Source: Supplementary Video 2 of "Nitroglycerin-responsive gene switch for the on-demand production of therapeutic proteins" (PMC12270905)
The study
The authors build a gene switch from human parts, intended to put a chosen gene under the control of nitric oxide (NO). Cells carry soluble guanylate cyclase (NO sensor that makes cGMP) and the cGMP-dependent kinase PKG1, which is meant to act through the cell's own CREB on a synthetic promoter, P_CRE. The work is aimed at implanted cells that make therapeutic proteins.

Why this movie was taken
It is part of the characterisation of the switch's timing in cultured cells. The reporter is the fluorescent protein TurboGFP (green), driven by P_CRE. Cells were treated with DETA NONOate, a chemical that releases NO over hours; the dose for this movie is not given. The surrounding text concerns engineered human HEK-293 cells, but the caption does not name the line. Companion movies show vehicle (DMSO) cells and an iRFP670 control channel. Single panel, 10× objective, live fluorescence microscopy. Printed clock runs from 0 to 42 h in 22 frames (about 2 h apart if evenly spaced). Scale bar 100 µm.

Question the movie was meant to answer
Does green reporter fluorescence change during exposure to the NO donor, and if so, when and in which cells?

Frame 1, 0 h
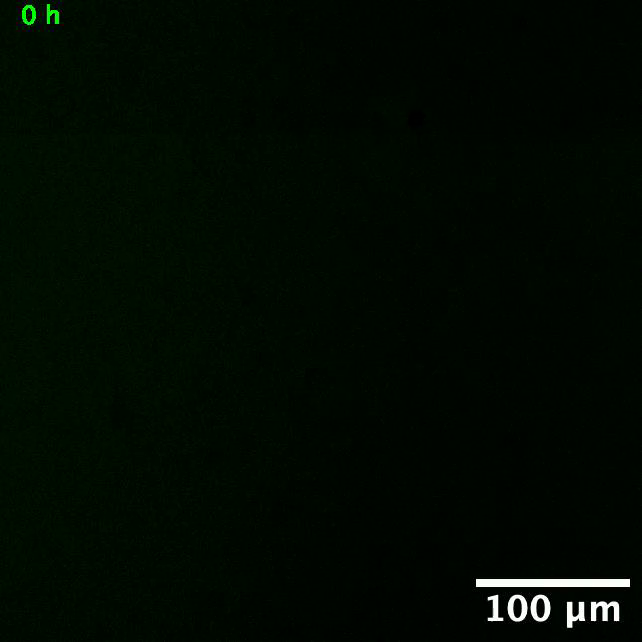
The cells, probably engineered HEK-293, carry a relay meant to turn nitric oxide into gene expression. NO diffuses through the membrane and binds the haem of soluble guanylate cyclase, which then makes cGMP from GTP; cGMP releases PKG1 from autoinhibition. In other work, PKG1 can phosphorylate CREB at Ser133, which recruits the co-activators CBP/p300, and here that should drive P_CRE and TurboGFP. DETA NONOate decays with a half-life of roughly 20 h at physiological pH and 37 °C, so it should supply NO for much of the recording rather than as a brief pulse. The movie asks when reporter protein builds up and whether all cells respond alike. Signalling to CREB can take minutes, but transcription, translation and chromophore maturation should delay visible fluorescence by hours.

At 0 h the reporter is off, or below detection: no cell stands out from a faint, uneven haze that is probably medium or illumination background. Basal P_CRE activity therefore looks low at this display setting, which matters because cAMP–PKA and calcium signals in the cell can also activate CREB. The darkness here is not empty ground: the companion iRFP670 movie of the same cells already shows roughly 180 of them at 0 h, over nearly half the field, so they are present and making protein but not TurboGFP. In this movie alone silent cells stay invisible.

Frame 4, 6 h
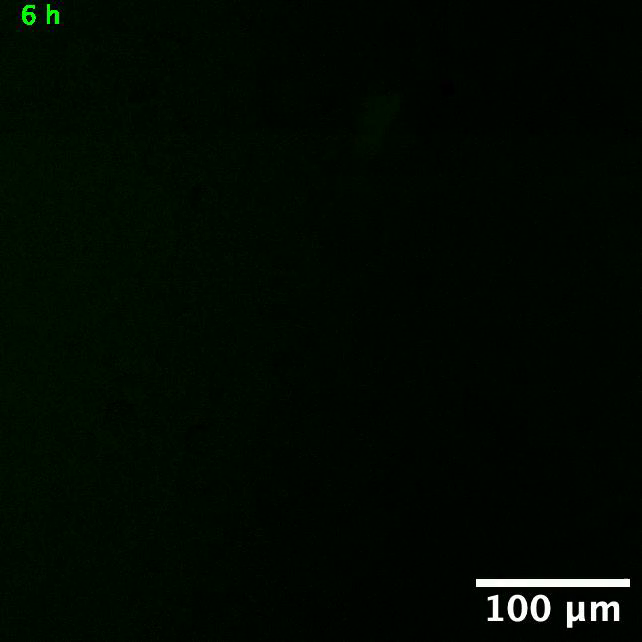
A single cell, or perhaps two touching cells, is probably the first to accumulate detectable TurboGFP, while everything else stays dark. Its signal is barely suggested at 2 h, somewhat clearer at 4 h and a distinct faint patch by 6 h. The patch is roughly 45 µm long and stays in nearly the same place, which fits a spread, attached cell whose reporter is building up rather than passing debris.

The slow rise suits a stable protein whose synthesis outpaces loss, so P_CRE was probably already active well before 6 h. Why this cell leads is a guess: it may carry more copies of the sensor, kinase or reporter, or have higher basal CREB activity. The last possibility means one early cell cannot by itself show that NO is the cause. No cell is detectable by 6 h in the companion vehicle movie, but its display floor is darker and could hide a signal this faint. Other cells here may already be transcribing the reporter but remain below detection.

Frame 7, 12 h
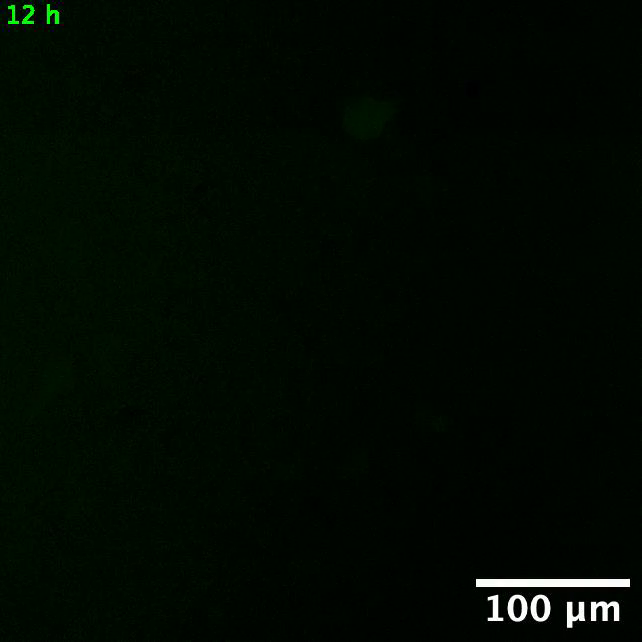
The leading cell keeps adding TurboGFP faster than it loses it, and a few others may now be reaching detection. Its signal rises gradually from 6 to 12 h with no sudden jump, as expected if P_CRE stays active and a long-lived reporter accumulates. Over the same hours the cell draws in from an elongated form to a triangular, then more compact one about 35 µm across. That remodelling supports a living, attached cell. The area it covers stays near 700 µm² while its summed signal rises by roughly 60%, so the gain is mostly added reporter rather than a thicker cell. One cell versus two touching cells is still unresolved.

At 12 h very faint patches appear far from this cell, the clearest about 250 µm away. If they persist, they are probably cells with weaker or later reporter output. NO diffuses readily, so such staggered onset would more likely reflect differences in relay components or basal CREB activity than in NO supply.

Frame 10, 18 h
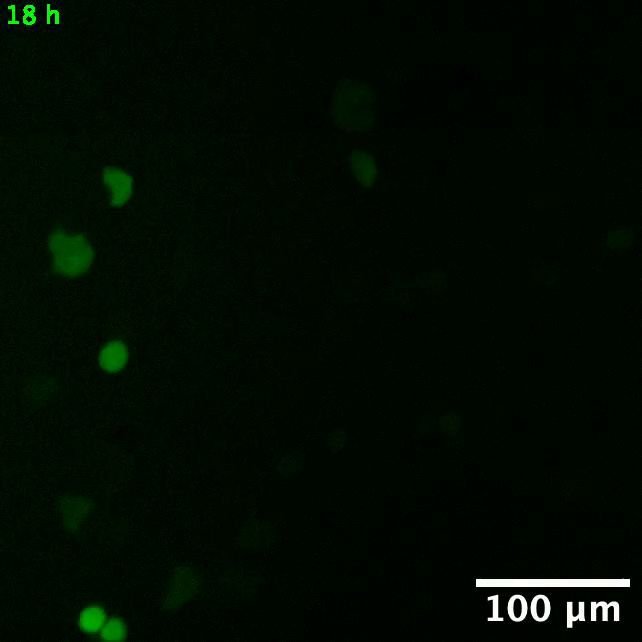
P_CRE output is now spreading through the population: at least a dozen cells have detectable TurboGFP, and the strongest went from barely visible at 14 h to the brightest present by 18 h. Such steep rises suggest that these cells' transcription sped up late, more than steady slow accumulation would. NO probably levels off early with this donor, so the delay more likely lies in the relay or in reporter expression, though that is a guess.

The 12 h faint patch about 250 µm from the first cell persists, supporting a weakly expressing cell. The first cell itself gains only slightly over these 6 h and has been overtaken, so early onset does not predict strong output.

One bright cell is replaced by two touching round bodies, each about 17 µm, between 16 and 18 h. Division is likely, but two rounded neighbours are possible. Another cell rounds up, through mitosis or loosening attachment, and the added thickness exaggerates its brightening.

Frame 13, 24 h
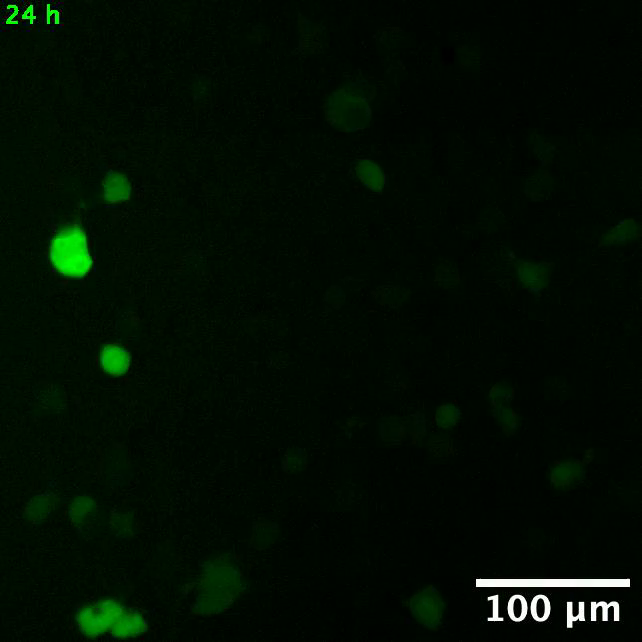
P_CRE output is widening across the population and rising very unequally: roughly two dozen cells now carry detectable TurboGFP, most of them weakly, while one attached cell surges past all the others. That cell brightens at every step from 18 to 24 h while drawing in only slightly, so thickness alone is unlikely to explain the gain and reporter synthesis has probably accelerated. It also extends a thin process toward its neighbour, which stays flat or dims slightly; process contact or exchange cannot be judged. With the donor shared, such different courses in adjacent cells favour cell-to-cell differences in the relay or reporter.

The touching round pair spreads again by 20 h and stays bright, as daughters do after mitosis, strengthening the division reading without proving it. The nearby round cell stays round for all 6 h, too long for ordinary mitosis, so loosened attachment or mitotic arrest is likelier. It retains and gains TurboGFP, which argues against membrane rupture.

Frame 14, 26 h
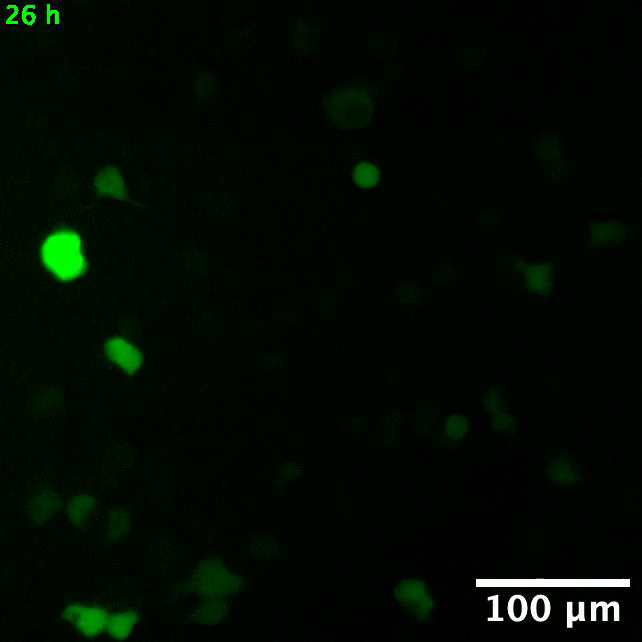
P_CRE output keeps diverging between cells rather than rising in step: the strongest cell gains TurboGFP again, while the typical weak expresser gains only about a tenth over these 2 h, and some not at all. The strongest cell now saturates the display, so further accumulation in it cannot be judged. It has become rounder without shrinking, and the process toward its neighbour is no longer visible. The neighbour goes from compact to teardrop-shaped with a thin tail pointing elsewhere, without brightening, so its cytoskeleton and adhesions are remodelling independently of reporter gain.

The long-rounded cell has become a block about 27 by 17 µm. It is probably re-spreading, though delayed division is possible; no clear furrow shows. The change makes permanent detachment unlikely. It looks slightly dimmer, yet its summed signal rises by about 12%, so thinning hides a continuing gain. Elsewhere, a previously oval expressing cell has rounded to about 17 µm, either entering mitosis or loosening its attachment. Its summed signal rises by about three-quarters, more than rounding alone should give. Whether it divides or re-spreads should help distinguish these.

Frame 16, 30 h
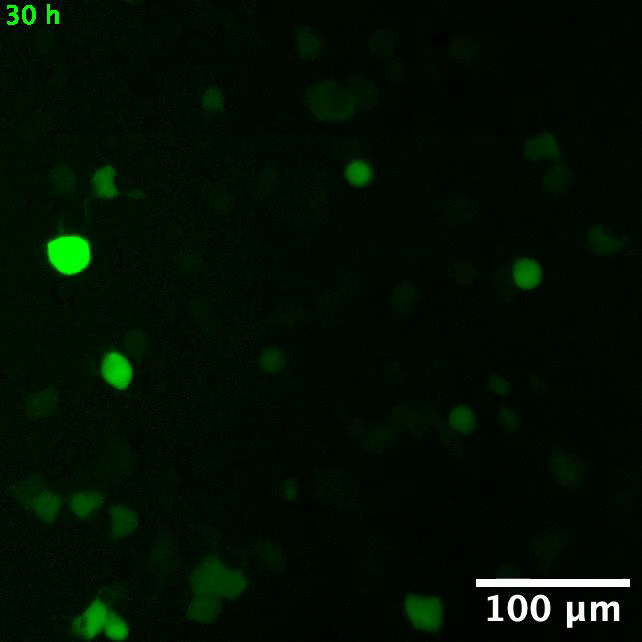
P_CRE output is still rising in many weak expressers, not just the leaders: several faint cells become clearer between 26 and 30 h, more than the slight rise in background would explain. Donor NO, if still being released, could sustain this, but a stable reporter would also keep accumulating from earlier mRNA. The strongest cell pushes out two lobes by 28 h, then retracts them by 30 h, showing active remodelling of its cortex while saturation hides any gain. Its neighbour extends a thin process toward it without brightening clearly.

The long-rounded cell did not re-spread as I suggested: it rounds up again by 28 h, becomes oval by 30 h and brightens, with no division seen. The cell that had rounded by 26 h remains single and round, favouring loosened attachment or mitotic arrest over ordinary mitosis. A third cell withdraws its processes and rounds up, so part of its brightening may be thickness. NO stress is possible, but the companion iRFP670 movies show rounded cells at 0 h in this field and in the vehicle field, so rounding need not be a response to NO.

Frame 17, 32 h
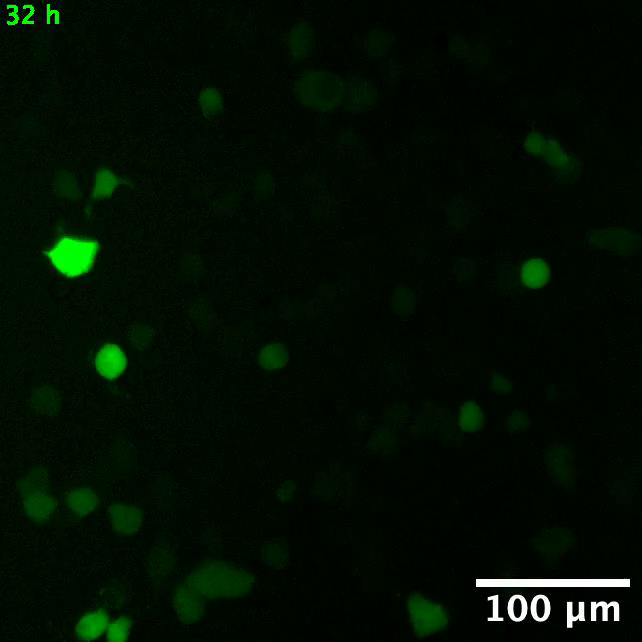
Weak expressers keep gaining TurboGFP, typically about a tenth over these 2 h, so P_CRE output or stored mRNA is still adding reporter. The most conspicuous change is in attachment and shape. A round TurboGFP-positive cell about 17 µm across vanishes between 30 and 32 h, leaving no visible daughters or remnant. It most likely detached and drifted away, as a loosely held cell would, but rupture with loss of its soluble reporter would look the same. Its disappearance does not mean P_CRE switched off: a stable protein should not clear that fast, and in the companion movie iRFP670 at the same place also falls by about half.

The strongest cell goes from rounded to angular with pointed corners, so it is probably regaining adhesions, while its neighbour's thin process now shows only as fragments. The long-rounded cell becomes rounder still, undivided and bright. Far from these, an angular expressing cell gives way to two small touching bodies, each about 13 µm and brighter. Division is plausible, though a neighbour moving alongside is possible; whether they spread as a pair should help.

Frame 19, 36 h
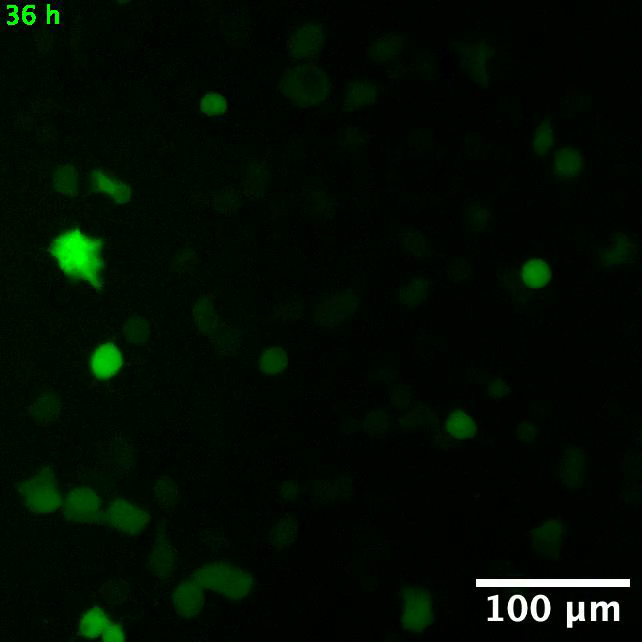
The strongest cell is re-spreading, which supports my reading at 32 h that it was regaining adhesions. It extends a horn-like projection by 34 h, then replaces it with a spiky outline and a longer point on its opposite side by 36 h. Its margins now fall below display saturation as its outline widens by about a fifth, so the reporter is spread through a thinner cell. Its summed signal does not rise even though far less of it is now clipped, so net TurboGFP gain has probably stopped and some loss is likely. Its neighbour withdraws its processes and becomes a short dumbbell, with no division shown.

The two small touching bodies move apart by 34 h and lie about 20 µm apart at 36 h, one spindle-shaped and one round. Both dim as they enlarge, as re-spreading daughters would, so division gains support, although an overlapping faint cell blurs the evidence.

Weak expressers follow the opposite course: about 70% brighten at each 2 h step, typically by 15–20%, so P_CRE output or stored mRNA probably still adds reporter. The long-rounded cell stays bright and undivided, keeping its soluble reporter and so probably an intact membrane, but its summed signal is flat, so its synthesis now only matches loss.

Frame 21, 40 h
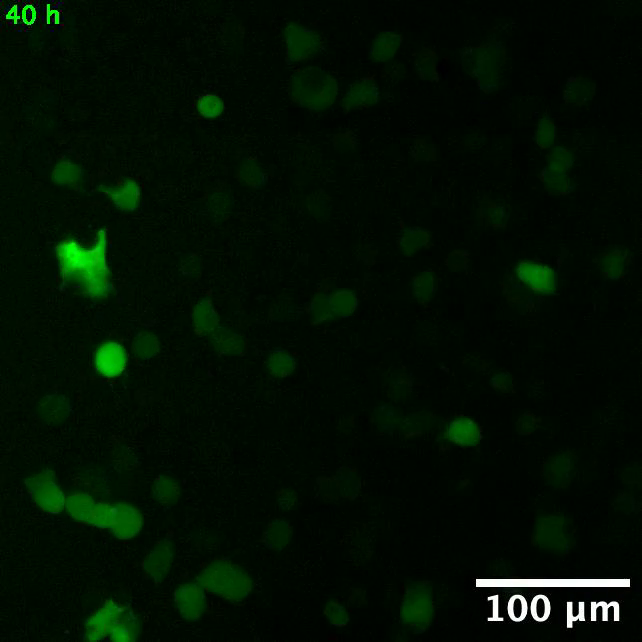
The strongest cell is now stretched between a few holdfasts, a different kind of remodelling from its earlier rounding. A notch appears in its edge by 38 h and deepens by 40 h into a smooth inward arc beside a thin horn. In other adherent cells such arcs form where actomyosin pulls the edge in between adhesions, so that is probably at work here. More of this cell falls below display saturation as it spreads and thins, but its summed signal also falls by about a tenth while the long-rounded cell's does not. Net TurboGFP loss is therefore likely, though a rise out of focus is possible; a field-wide fading of the dye or lamp is not. Its neighbour goes from dumbbell to rounded body with one tapered tail, making a completed division there less likely.

A cell still round at 38 h becomes an angular block about 25 by 15 µm by 40 h, through re-spreading or early division. The putative daughters stay dim and change shape, but overlap still blurs their identity.

Most weak expressers become clearer without obvious rounding, by about a tenth per 2 h, so their reporter synthesis probably still exceeds loss. The long-rounded cell remains bright and undivided.

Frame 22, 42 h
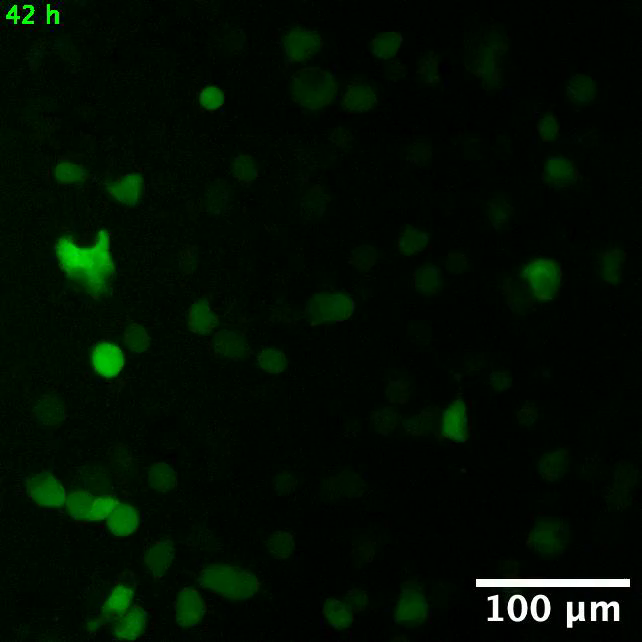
P_CRE output is still rising across the population over these last 2 h: weak expressers gain about a tenth, as in the preceding steps, and signal outside the strongest cell grows by about 7%. The strongest cell goes the other way, losing about 9% of its summed signal, so it no longer saturates the display. Cells also change shape. The angular block that had been round at 38 h widens into a single cell about 25 µm across, dimmer toward its middle, so re-spreading now looks likelier than early division. Another bright, nearly round cell becomes a tall wedge, probably by gripping the substrate at new points. The strongest cell keeps its inward arc and horn, as expected if adhesions still hold its corners, while its neighbour pulls in its tail and becomes triangular. The long-rounded cell remains bright and undivided.

Across the movie, TurboGFP builds up over many hours, first in one cell by about 6 h, in a dozen by 18 h, then in dozens at very unequal levels, with no plateau reached. That suits a slow relay with a stable reporter and cell-to-cell differences in its components. The companion vehicle movie shows nothing until after 30 h and only four faint cells by 42 h, which supports dependence on the donor, though its display floor is darker. The iRFP670 movie of this field resolves about 200 cells at 42 h, and roughly a third carry detectable TurboGFP.

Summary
Nitric oxide from the donor should activate soluble guanylate cyclase. The resulting cGMP should release PKG1, which is meant to drive P_CRE through CREB. The movie shows only the last product, TurboGFP. No cell is clearly detectable at 0 h, although the companion iRFP670 movie shows roughly 180 cells there, so basal output is low at this display setting. One cell, or two touching, becomes distinct by about 6 h, and a few faint ones may join by 12 h. At least a dozen carry reporter by 18 h, roughly two dozen clearly by 24 h, and dozens by 42 h. Levels stay very unequal: one cell brightens from moderate at 18 h to display saturation by 26 h, then stops gaining and loses signal toward 42 h. Weak expressers typically gain about a tenth or more every 2 h, including from 40 to 42 h, so the population has not reached a plateau. Continued synthesis of a stable protein probably explains this. Cells meanwhile round, spread and move. Some probably divide, and at least one vanishes, most likely by detaching.

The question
Reporter fluorescence clearly rises during donor exposure: it is absent or below detection at 0 h, sparse at 6 h, evident in a dozen cells at 18 h and widespread by 36–42 h. The main rise starts between 12 and 16 h. Of about 200 cells resolved by iRFP670, roughly a tenth have detectable TurboGFP at 18 h and a third at 42 h; crowding makes these fractions approximate. In the vehicle movie nothing is detectable until after 30 h and only four faint cells appear by 42 h. This supports dependence on the donor, with the limits that it is one field and its background is cut to black, so the displays may not match. The iRFP670 control also rises, about 2.4-fold here and 1.9-fold with vehicle, too little to explain the reporter. The movies cannot show that the signal runs through guanylate cyclase and PKG1; that needs each blocked. Visible onset lags P_CRE activation, and rounding and saturation prevent brightness from being read directly as promoter activity.

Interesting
1. One cell accelerates late, between 18 and 26 h, while its neighbour, similar at 18 h, gains nothing further. Across the field, TurboGFP barely tracks iRFP670 brightness, so general protein output alone is a poor explanation. The strong cell may carry more relay components or reporter copies, or have entered a more CREB-active state. I am confident of the divergence but not its cause. Single-cell clones with a cGMP sensor would help separate these.

2. One bright cell stays mostly rounded from 18 to 42 h, apart from a block-like shape at 26 h, with no division seen. Its TurboGFP doubles by 28 h and then stays flat while weak cells keep gaining. Retained reporter suggests an intact membrane, and the plateau suggests that synthesis only matches loss. Loosened attachment or mitotic arrest, which lowers transcription, is possible. A DNA label, phospho-histone H3 staining and a viability dye would distinguish these.

3. The strongest cell goes from rounded at 30 h to spiky at 36 h, with an inward arc at 42 h. In spread platelets, NO acting through cGMP and PKG phosphorylates VASP, inhibits RhoA and dissolves stress fibres [PMC5813033], so the relay might also affect adhesion; this is speculative, and rounded cells are present in the vehicle field too. Tests include cells lacking PKG1, kinase-dead PKG1, spent donor, and actin and adhesion markers.

